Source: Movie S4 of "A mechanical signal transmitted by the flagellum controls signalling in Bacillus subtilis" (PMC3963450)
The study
The authors ask whether flagellar rotation is linked to the activity of the DegS-DegU two-component system. They interfere with rotation through mutations, an inducible flagellar clutch protein, or an antibody against the flagellar filament protein Hag, and measure reporter activity and secreted products.

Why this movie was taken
It belongs to the antibody experiment, as a control. Wild-type cells carrying a PdegU-lacZ reporter (not visible here) were grown in liquid LB to OD600 0.4. If Movie S4, pre-immune serum (1:20, no Hag antibody) was added 30 min before filming; if Movie S3, nothing was added and filming was 30 min into the time course. Cells are in a thin channel between slide and coverslip. Single panel, phase contrast, 40x objective, no fluorescent marker; in-focus cells are dark rods. Playback is 5 frames per second; the real frame interval is not stated. Red scale bar: 100 pixels.

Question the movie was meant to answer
How do the cells behave in this control condition, and do they move?

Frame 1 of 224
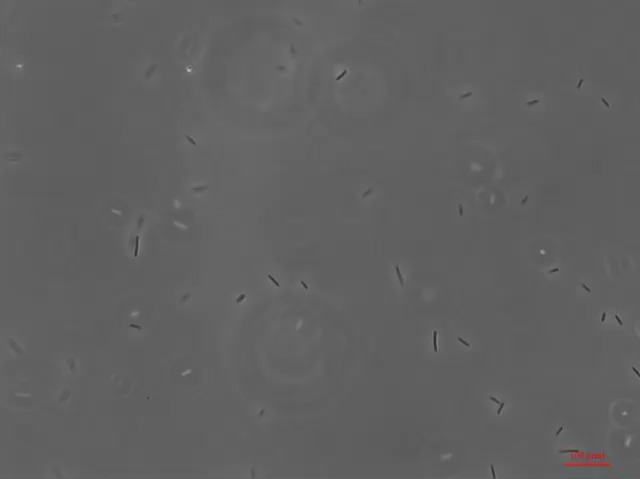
These are *Bacillus subtilis* cells in mid-exponential growth, a stage when many wild-type cells are singly dispersed and flagellated. In this species, rotary motors all over the cell body, with MotA-MotB stators powered by the proton gradient, turn long helical filaments built from Hag. When the filaments bundle, the cell runs; when the bundle comes apart, it tumbles and reorients. The filaments are too thin to see here, so their rotation has to be inferred from how the cell bodies move.

The study asks whether DegS-DegU senses that rotation: DegS phosphorylates DegU, which helps control degU itself and secreted products. Anti-Hag antibody should hinder rotation by binding or cross-linking filaments. This control has no such antibody, so it tests whether the cells swim without that load, and with pre-immune serum if that was added.

At the start the population is well dispersed, mostly short single rods. A few are about twice as long, probably nearing division or not yet separated, and one angled pair touches; there are no long chains or large clumps. Dark, sharp cells and pale or blurred ones lie at different depths, so cells occupy the fluid rather than one surface. Their varied orientations fit free suspension, but a single frame cannot separate swimming from drifting.

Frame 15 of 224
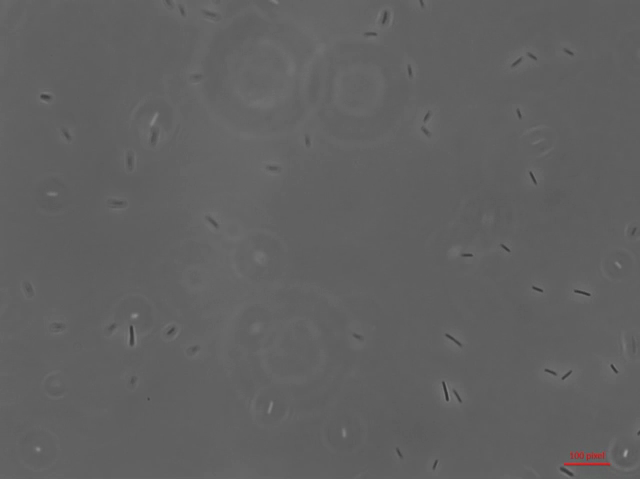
The cells are swimming, and each steers its own course, so flow through the channel cannot explain the movement. In one neighbourhood a long rod runs steadily along its axis for about four of its own lengths, while paler rods just beside it travel the opposite way and another crosses leftward. A typical swimmer gains about half a short body length per frame. Bodies mostly stay aligned with their paths, as expected when a bundle of rotating Hag filaments pushes from behind. Diffusion would produce jitter rather than such sustained tracks.

Most of the traceable cells make smooth runs without a sharp tumble. Several instead bend their courses gradually, probably through hydrodynamic drag near glass or uneven thrust from the bundle. Some cells fade or sharpen as they change depth. The angled pair parts at once, so it was a passing encounter rather than attached sisters or a clump.

Not every cell keeps pace: a bright, out-of-focus rod near the lower-right corner shifts only about one short body length, so it is pitched steeply or propelled weakly. Flagellar rotation nevertheless appears intact in most of this control. DegS-DegU activity itself is not visible, and absolute speed is unknown without the real frame interval.

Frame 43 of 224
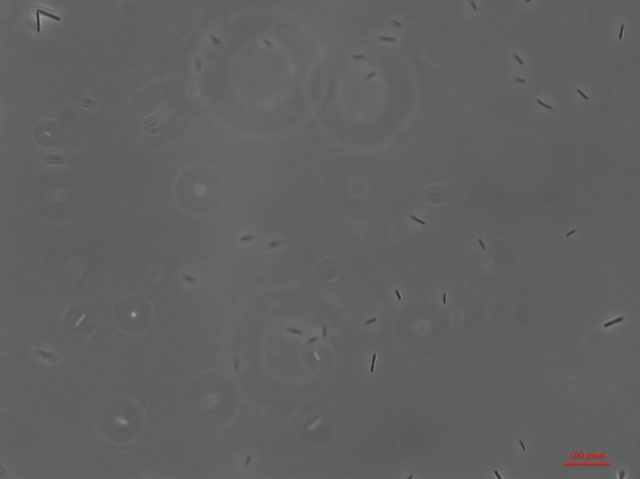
The cells keep swimming under their own power, and several long rods hold single runs through the whole interval. One travels about ten body lengths on a nearly straight path toward the upper left. Another runs the opposite way for about seven lengths, and its axis turns with its path as the course bends from descending to climbing. Sustained bundle thrust would explain such tracks; with up to about 20 flagella per cell known in this species (PMC7940165), losing a few filaments from the bundle could steer gently without a full tumble.

Not all runs are unbroken. In the upper middle, a rod that swam in steadily meets another cell, stops, and stays within about half a body length while its axis turns through roughly 140 degrees. Its bundle may have come apart, or it may be briefly tethered to glass. At the upper left a short cell swims leftward, tips steeply and heads back nearly the way it came, so it tumbled or turned through depth.

At the upper left a pair of long rods already joined in a V swims in from the edge, arms leading, and narrows and reopens as it comes. Joined arrival favours incompletely separated sisters over a chance meeting.

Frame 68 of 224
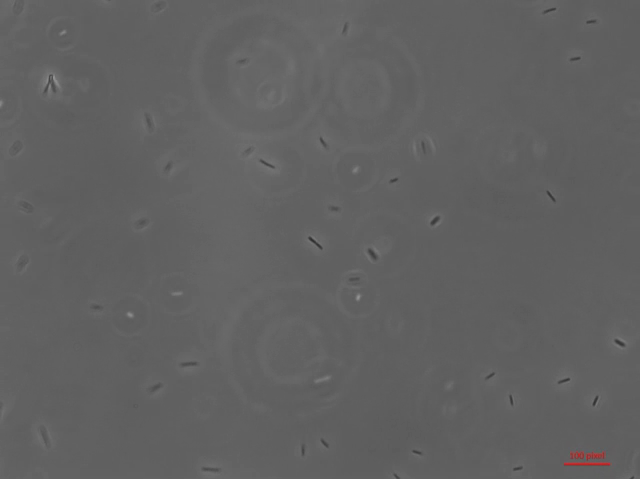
The two long rods joined in a V behave as hinged sister cells that roll as they swim. They keep their junction while travelling about three arm lengths down the left side of the field, arms leading and hinge trailing. Their V opens wide and collapses almost to one rod four times, about once every six frames. Such a regular beat fits a fairly stiff V seen alternately face-on and edge-on as the bodies counter-rotate against their flagellar bundles, better than a loosely flexing joint; probably uncut septal wall holds the sisters. Partly opposed thrust and extra drag could explain why single long rods outpace the pair.

One such rod covers about nine lengths almost straight; another covers about seven, gradually veering left. In the upper middle, the rod that had stopped and turned in place starts again within a few frames and runs off the field at normal speed. Its motors were evidently still able to drive it, so the halt was a pause or brief attachment rather than lost motility.

One end-on cell stays in place as neighbours pass in different directions. It may be attached to glass by a pole or nonmotile, so motility is widespread but not universal.

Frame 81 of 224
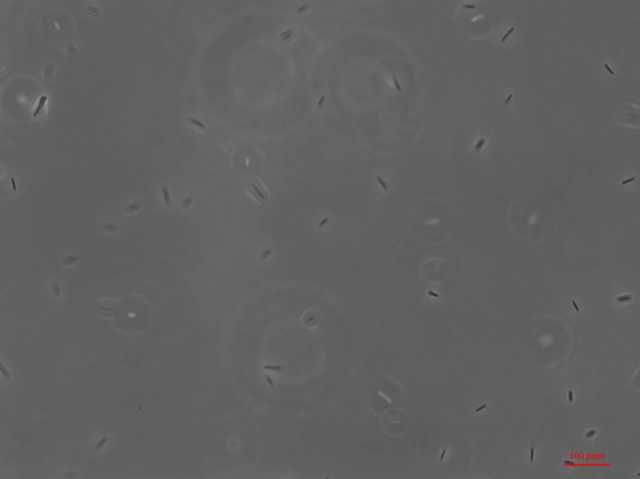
The hinged sister cells keep rolling as a fairly stiff V. They open wide, collapse almost to one rod, open again and collapse again on the same beat of about six frames, while their shared end persists and the pair advances only about one arm length. As they close, one arm blurs beside or behind the sharp one, as expected if it swings above or below its sister when the V comes edge-on. The bodies probably counter-rotate against their flagellar bundles, though some bending cannot be excluded.

Nearby, a single long rod covers about four lengths, its axis swinging around a nearly straight path, consistent with body wobble. Flagellar bundles set at an angle to a long body are expected to cause such wobble (PMC7940165). It meets a short cell early on; both continue, so contact does not make them stick.

The end-on cell still holds its place as another swimmer passes closely, strengthening the case for attachment or lost motility.

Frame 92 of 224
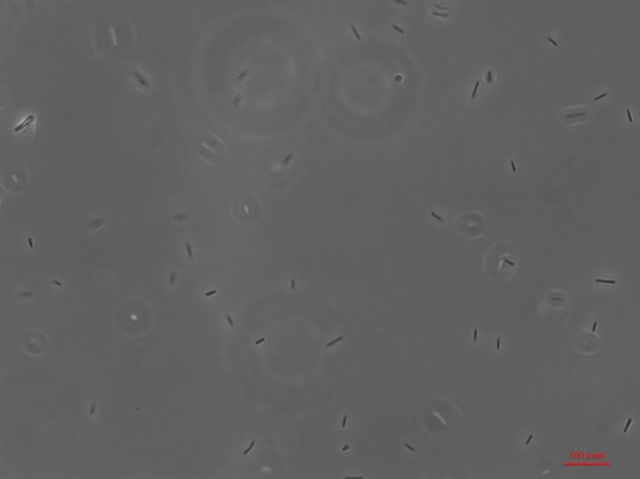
The hinged sisters keep rolling as they swim. From nearly closed, their V opens, closes, reopens and narrows again on the same beat of about six frames, and they advance only about one arm length, arms still leading. A short rod climbs toward them over about four lengths, its axis swinging side to side as body wobble would make it. It reaches one arm just as the V narrows for the last time; that closing comes on schedule, so it needs no contact, although the two images overlap.

Cells also swim along the depth of the channel. One newly end-on cell, in the upper half, barely moves sideways but changes from a bright spot to a dark disc, so it is probably moving through the focal plane. By contrast, the long-standing end-on cell keeps its place and stays bright, favouring attachment or lost motility over swimming in depth.

Near the upper right, a long rod and a shorter cell pass closely in opposite directions without sticking, so the control cells remain motile and unclumped.

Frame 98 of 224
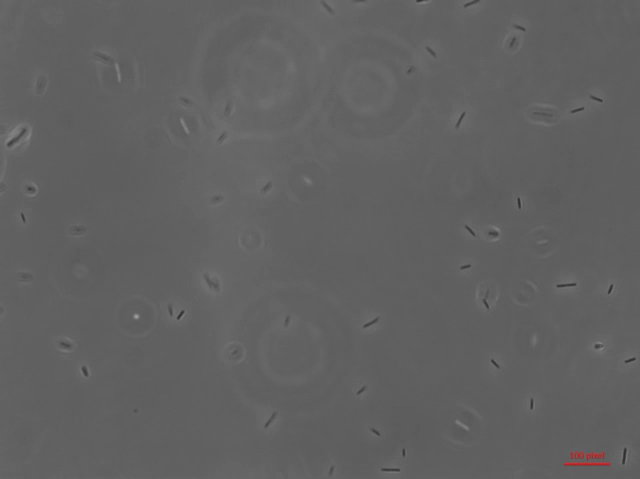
The short rod swims on past the hinged sisters without sticking: it overlaps the pair, emerges beyond their hinge and continues away. The sisters meanwhile open wide, then narrow almost to one rod on their usual beat of about six frames while advancing only about one arm length. The passing cell did not disturb that rhythm, which fits another roll of a stiff V as the bodies counter-rotate against their bundles.

The newly end-on cell in the upper half tips back into a short rod and moves off, so it was a swimmer pitched along the depth. Near the right edge, another cell comes into focus, briefly turns end-on, then lengthens again with little sideways travel, suggesting a swim or pitch through depth. The long-standing end-on cell still keeps its place.

Two long rods each cover about two lengths in opposite directions, so the control cells keep propelling themselves independently. Two paler rods overlap at the end; whether they separate is not yet visible.

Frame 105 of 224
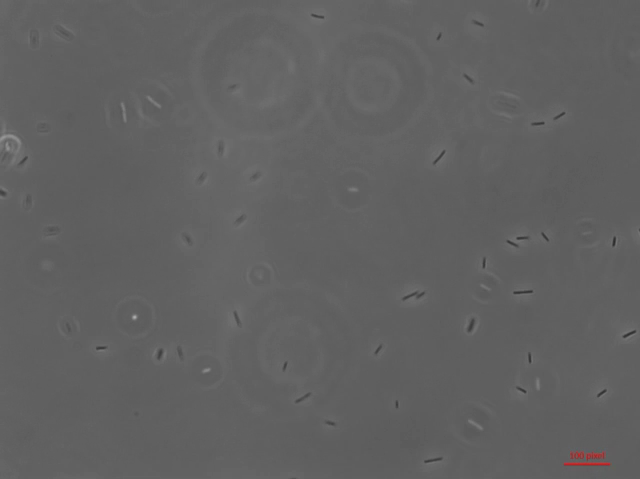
The swimmers keep meeting and parting without sticking, as expected when no antibody cross-links their Hag filaments. The two paler rods that overlapped last time have slid apart and swum off in opposite directions. Near the long-standing end-on cell, two short rods form a brief Y, swap sides and separate; another pair just below makes a T and also parts. Some of these overlaps may be crossings at different depths rather than true contact, and either way propulsion continues. A long rod and a short one approaching from opposite directions now overlap, with the outcome not yet visible.

The hinged sisters open from nearly one rod into a V, then blur into a ringed shape with little sideways progress, so they have probably pitched or swum out of the focal plane. Two single cells also turn end-on and then lengthen again; the one near the right edge then swims off along its axis, confirming it is motile. The long-standing end-on cell still does not move.

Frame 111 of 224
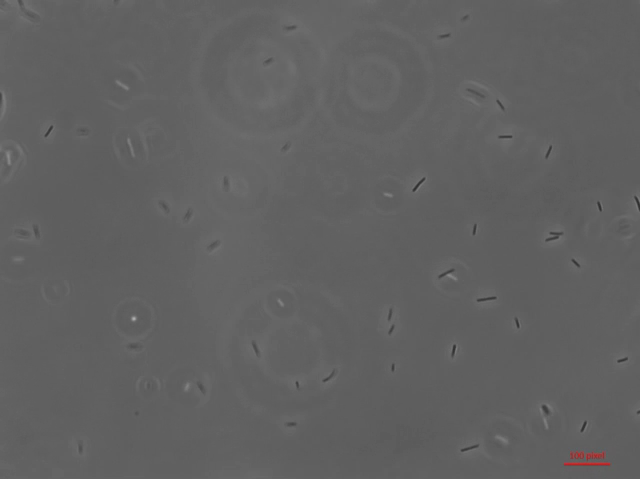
Close encounters still fail to trap the swimmers. The long and short rods overlapping last time slide apart and travel on in opposite directions; the short one then passes another short rod side by side, and both continue. Near the lower right, a dark rod crosses a bright one. Their opposite phase contrast places them at different depths, so at least this overlap probably involves no touching. By contrast, two short rods right of centre swim abreast for about three lengths and stay close, perhaps through shared flow or chance; they are not evidently stuck.

Just below the middle, a long rod advances only about two lengths while its axis swings and its body alternately looks straight and bent. It may be a slightly kinked cell or an unseparated pair, rolling as it counter-rotates against its flagellar bundle, though flexing at a septum is possible.

The hinged sisters remain out of focus near the left edge with little sideways progress. The long-standing end-on cell still does not move.

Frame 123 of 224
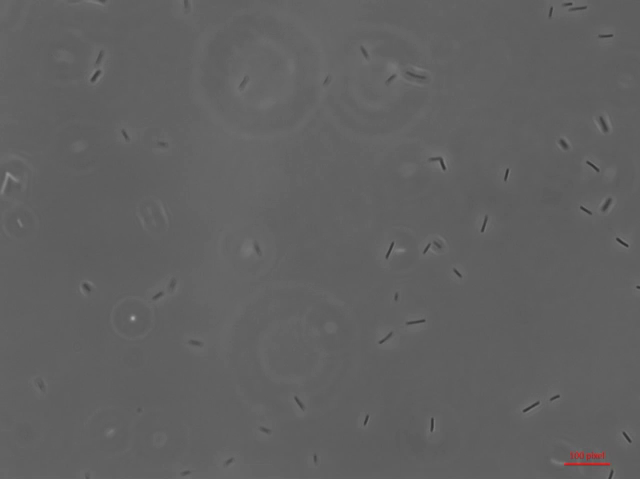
The control cells keep swimming and still do not clump. The short rods that swam abreast right of centre cross and diverge, so they were not joined. Nearer the middle, two single rods, one heading left and one climbing, now meet in a V. It resembles the hinged sisters, but both arrived independently, so this is a fresh encounter or an overlap at different depths.

The hinged sisters come back as a clear V with bright contrast, so they probably swam to the other side of the focal plane. Just before reopening, one arm shrinks to a bright spot as if pointing along the depth, supporting the rolling of a fairly stiff V.

A long bright rod nearby advances about three lengths while blurring, so it probably swims obliquely through depth. The kinked rod below the middle covers about four lengths at its earlier pace, its axis still swinging; a bent body evidently does not prevent steady propulsion. The long-standing end-on cell stays put.

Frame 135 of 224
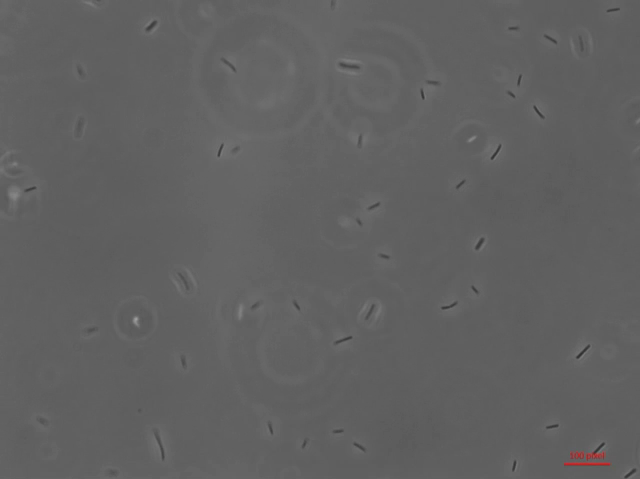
The cells still meet and part freely, as expected when no antibody cross-links their filaments. The two rods that had just met in a V separate almost at once, which confirms a passing encounter. Two pale rods at the upper left briefly form a similar V, then part in opposite directions. Below the middle, the kinked rod slides past a straight one going the other way, and each covers about four lengths.

The hinged sisters blur from a V into a bright patch, so they have probably swum or pitched farther from focus. A sharp dark rod passes across them, likely at another depth, and emerges free. The long bright rod that was blurring now shows a dark core, consistent with continued oblique swimming through depth.

The long-standing end-on cell stays in place. A swimmer closes on it and late on passes over or under it, so their images merge and the end-on cell looks briefly elongated; the merged shape gives no evidence that it leans. A very long, gently bent cell swims in from the lower edge, probably an unseparated pair, and its apparent bend already switches sides.

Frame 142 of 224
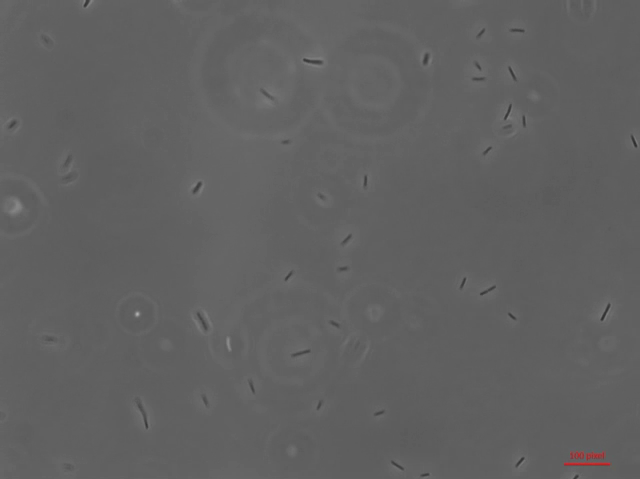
A swimmer that had passed over or under the long-standing end-on cell now separates as a curved bright body, slides away and blurs, leaving the end-on cell as the same compact spot in its old place. The close pass did not dislodge it, so attachment or lost motility still fits.

Elsewhere the cells keep swimming through the depth of the channel as well as across it. A long rod near the top advances about two lengths while sharpening into focus, whereas a rod below the middle fades almost completely as it travels. The kinked rod covers about two lengths, alternately looking bent and straight. The very long cell advances about one length while its bend switches from one side to the other in almost every frame. Both fit bent bodies rolling against their flagellar bundles. Flexing at a septum remains possible, and the very long cell switches so fast that the frames may be undersampling its true rate.

The rod that crossed the blurred sisters swims on, pales, and now meets another pale rod; whether they part is not yet visible.

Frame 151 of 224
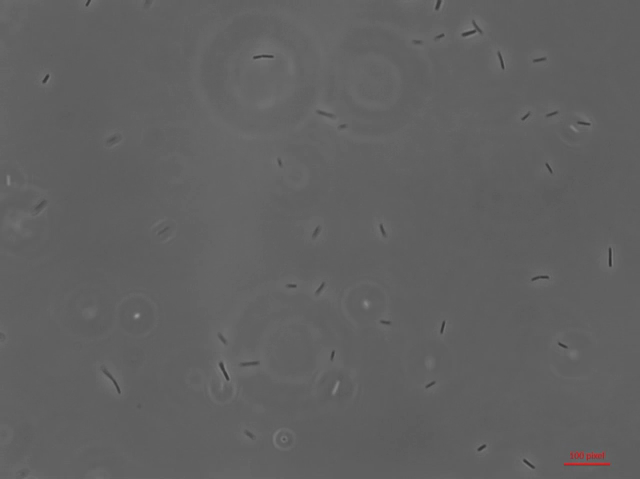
The swimmers keep propelling themselves and parting after meetings, so there is still no sign of filaments snagging one another. The two pale rods at the upper left briefly form a V, then swim off in different directions. In the busy upper-right group, two rods form an L and separate soon afterward; another pair just above now overlaps, with the outcome not yet visible.

Cells also travel obliquely through the channel. Left of centre, one rod fades out of focus while a longer one below it sharpens over about two lengths. Near the bottom, a blurred cell becomes a bright spot and then a ringed dot with little sideways travel, probably a pitched swimmer changing depth.

Right of centre, a kinked rod covers about three lengths, looking bent, straight, then bent again. The very long cell advances nearly one and a half lengths while its bend swaps sides and back about every three frames; body rolling could explain both.

The hinged sisters remain blurred near the left edge, and the long-standing end-on cell keeps its place.

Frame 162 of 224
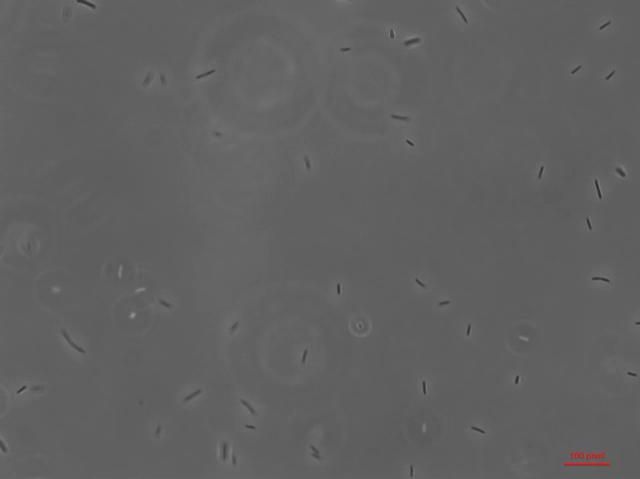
The very long cell probably has a fixed bend and rolls as it swims: its curve flips to the opposite side and back repeatedly while it advances about one and a half lengths. One apparent cycle takes about three frames and recurs steadily, which fits a body counter-rotating against its flagellar bundles better than random septal flexing. With so few frames per cycle, the true rotation could be faster than it looks.

Encounters still resolve without sticking. The overlapping pair in the upper-right group separates. Below and left of centre, two long rods touch end to side, then slide apart. Beside the long-standing end-on cell, one blurred patch resolves into two swimmers leaving in opposite directions, and the end-on cell barely shifts as one passes.

Cells also keep changing depth. A left-of-centre rod turns from dark to bright as it travels, while a bright one at the right darkens and sharpens into focus. A rod crosses the still-blurred hinged sisters and carries on toward the edge. Two pale rods at the upper left now lie close together, outcome pending.

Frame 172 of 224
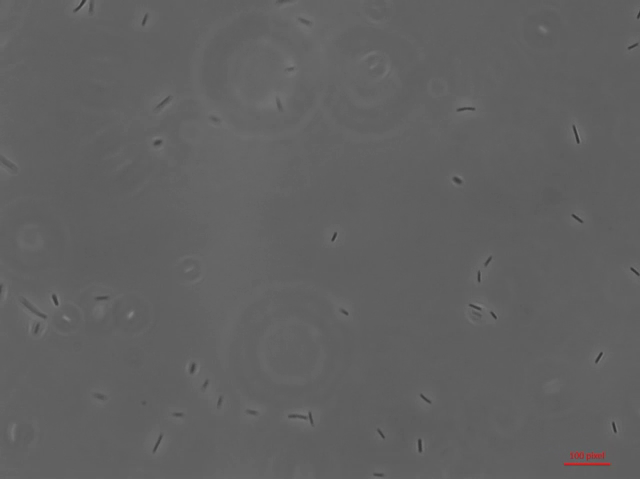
The cells keep swimming independently, and crowding does not trap them. Right of centre, several short rods converge from different directions, yet each keeps advancing. One out-of-focus cell slips across a dark rod there, probably at another depth. The two pale rods at the upper left part, one climbing as it sharpens, and at the lower left a short rod slides past a longer one going the other way.

The very long cell advances about one and a half lengths while its bend switches sides repeatedly, returning to the same side about every three frames as before. That persistence supports steady rolling against its flagellar bundles, though sampling this sparse leaves the true rate open.

Near the middle, a ringed dot shrinks to a bright point, then lengthens into a short rod that heads off, so it was a pitched swimmer levelling out.

The blurred sisters and the end-on cell barely move. At the upper-left edge a long rod also fails to make headway: its axis swings while it stays almost in place, so its bundles may not be pushing together. At bottom centre, a kinked rod meets another in an L, outcome pending.

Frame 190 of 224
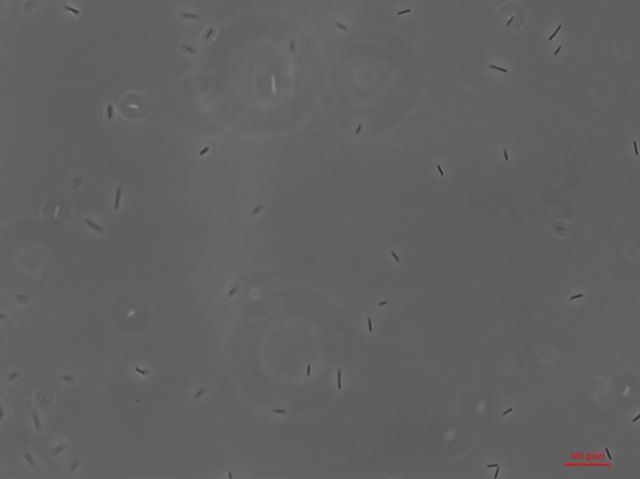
The cells still swim through their meetings unhindered, which argues against filament snagging in this control. At the upper right, two long rods approach on a collision course, form a V and pass, each keeping its heading. At bottom centre the L resolves at once; the kinked rod then crosses a second cell in another brief V and swims free. The crowded group right of centre disperses.

Near the left edge, a short rod climbs about eight lengths at a nearly constant rate, turning from dark to bright as it changes depth. It passes the blurred sisters without visibly slowing, while they shift only slightly. A steady pace fits a flagellar bundle driven continuously through a long run.

Near the top, a ringed cell contracts to a bright dot and then fades with little sideways travel, probably swimming along the depth. The very long cell leaves the field at the left edge, its bend still switching sides. The long-standing end-on cell stays put. The long rod at the upper-left edge advances less than one length while its axis swings through wide angles and dips in and out of focus, so it is agitated but not swimming forward.

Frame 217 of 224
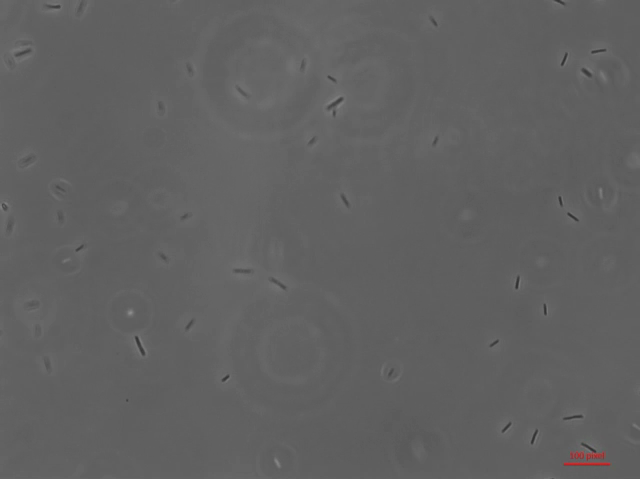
The control cells still swim steadily through close encounters, with no sign of slowing late in the movie. Two long rods on the left meet tip to tip in a V, then part. One descends about seven lengths, gaining about a quarter length per frame throughout, which fits a flagellar bundle driven without stalling. It passes right beside or over the long-standing end-on cell, which stays put. The other also covers about seven lengths, its axis turning with its path as it levels out.

A short kinked rod near the lower left runs about ten lengths down and across, changing from dark to ringed to bright, so it swims obliquely through the focal plane. A long rod in the upper middle bends its course and now overlaps a shorter one, outcome pending.

At the upper right a tight group forms and begins to spread within a few frames, again arguing against snagged filaments. The hinged sisters have faded too far to follow confidently.

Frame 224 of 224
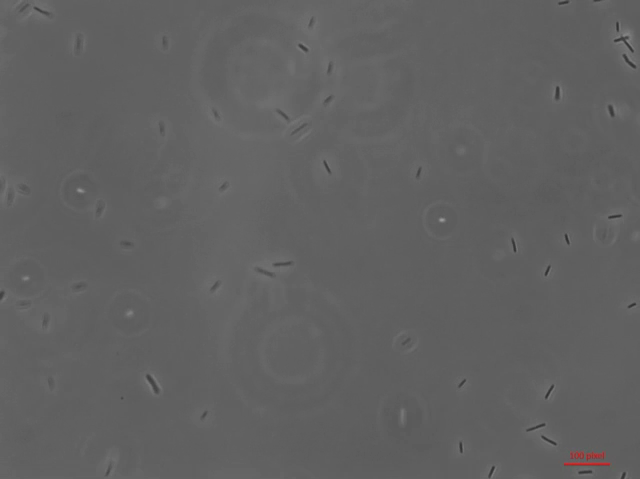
The control cells are still swimming when the movie ends. In the upper middle, the overlapping long and short rods pull apart: the long one continues down and away, blurring, while the short one climbs past. Near the centre, two long rods form a brief V and pass, one covering about two lengths and the other less than one.

Right of centre, a rod turns smoothly from descending to slightly climbing over about three lengths, its axis following its path. It turns counterclockwise as viewed, as nearly all the clearly curving cells in this movie do. Flagellated bacteria elsewhere circle near surfaces because body and bundle counter-rotate (PMC4438609), so a shared handedness makes drag near glass the likely cause here. A short neighbour descends about three lengths while its axis swings, again consistent with body wobble, as others climb the opposite way.

The end-on cell stays in place and the long rod at the upper-left edge still creeps and swings, but they are exceptions. Flagellar rotation therefore persists in most cells throughout this control, with pre-immune serum if it was added. Whether anti-Hag antibody stops it, and how DegS-DegU responds, needs the companion movies and reporter assays. A new cluster at the upper right remains unresolved.

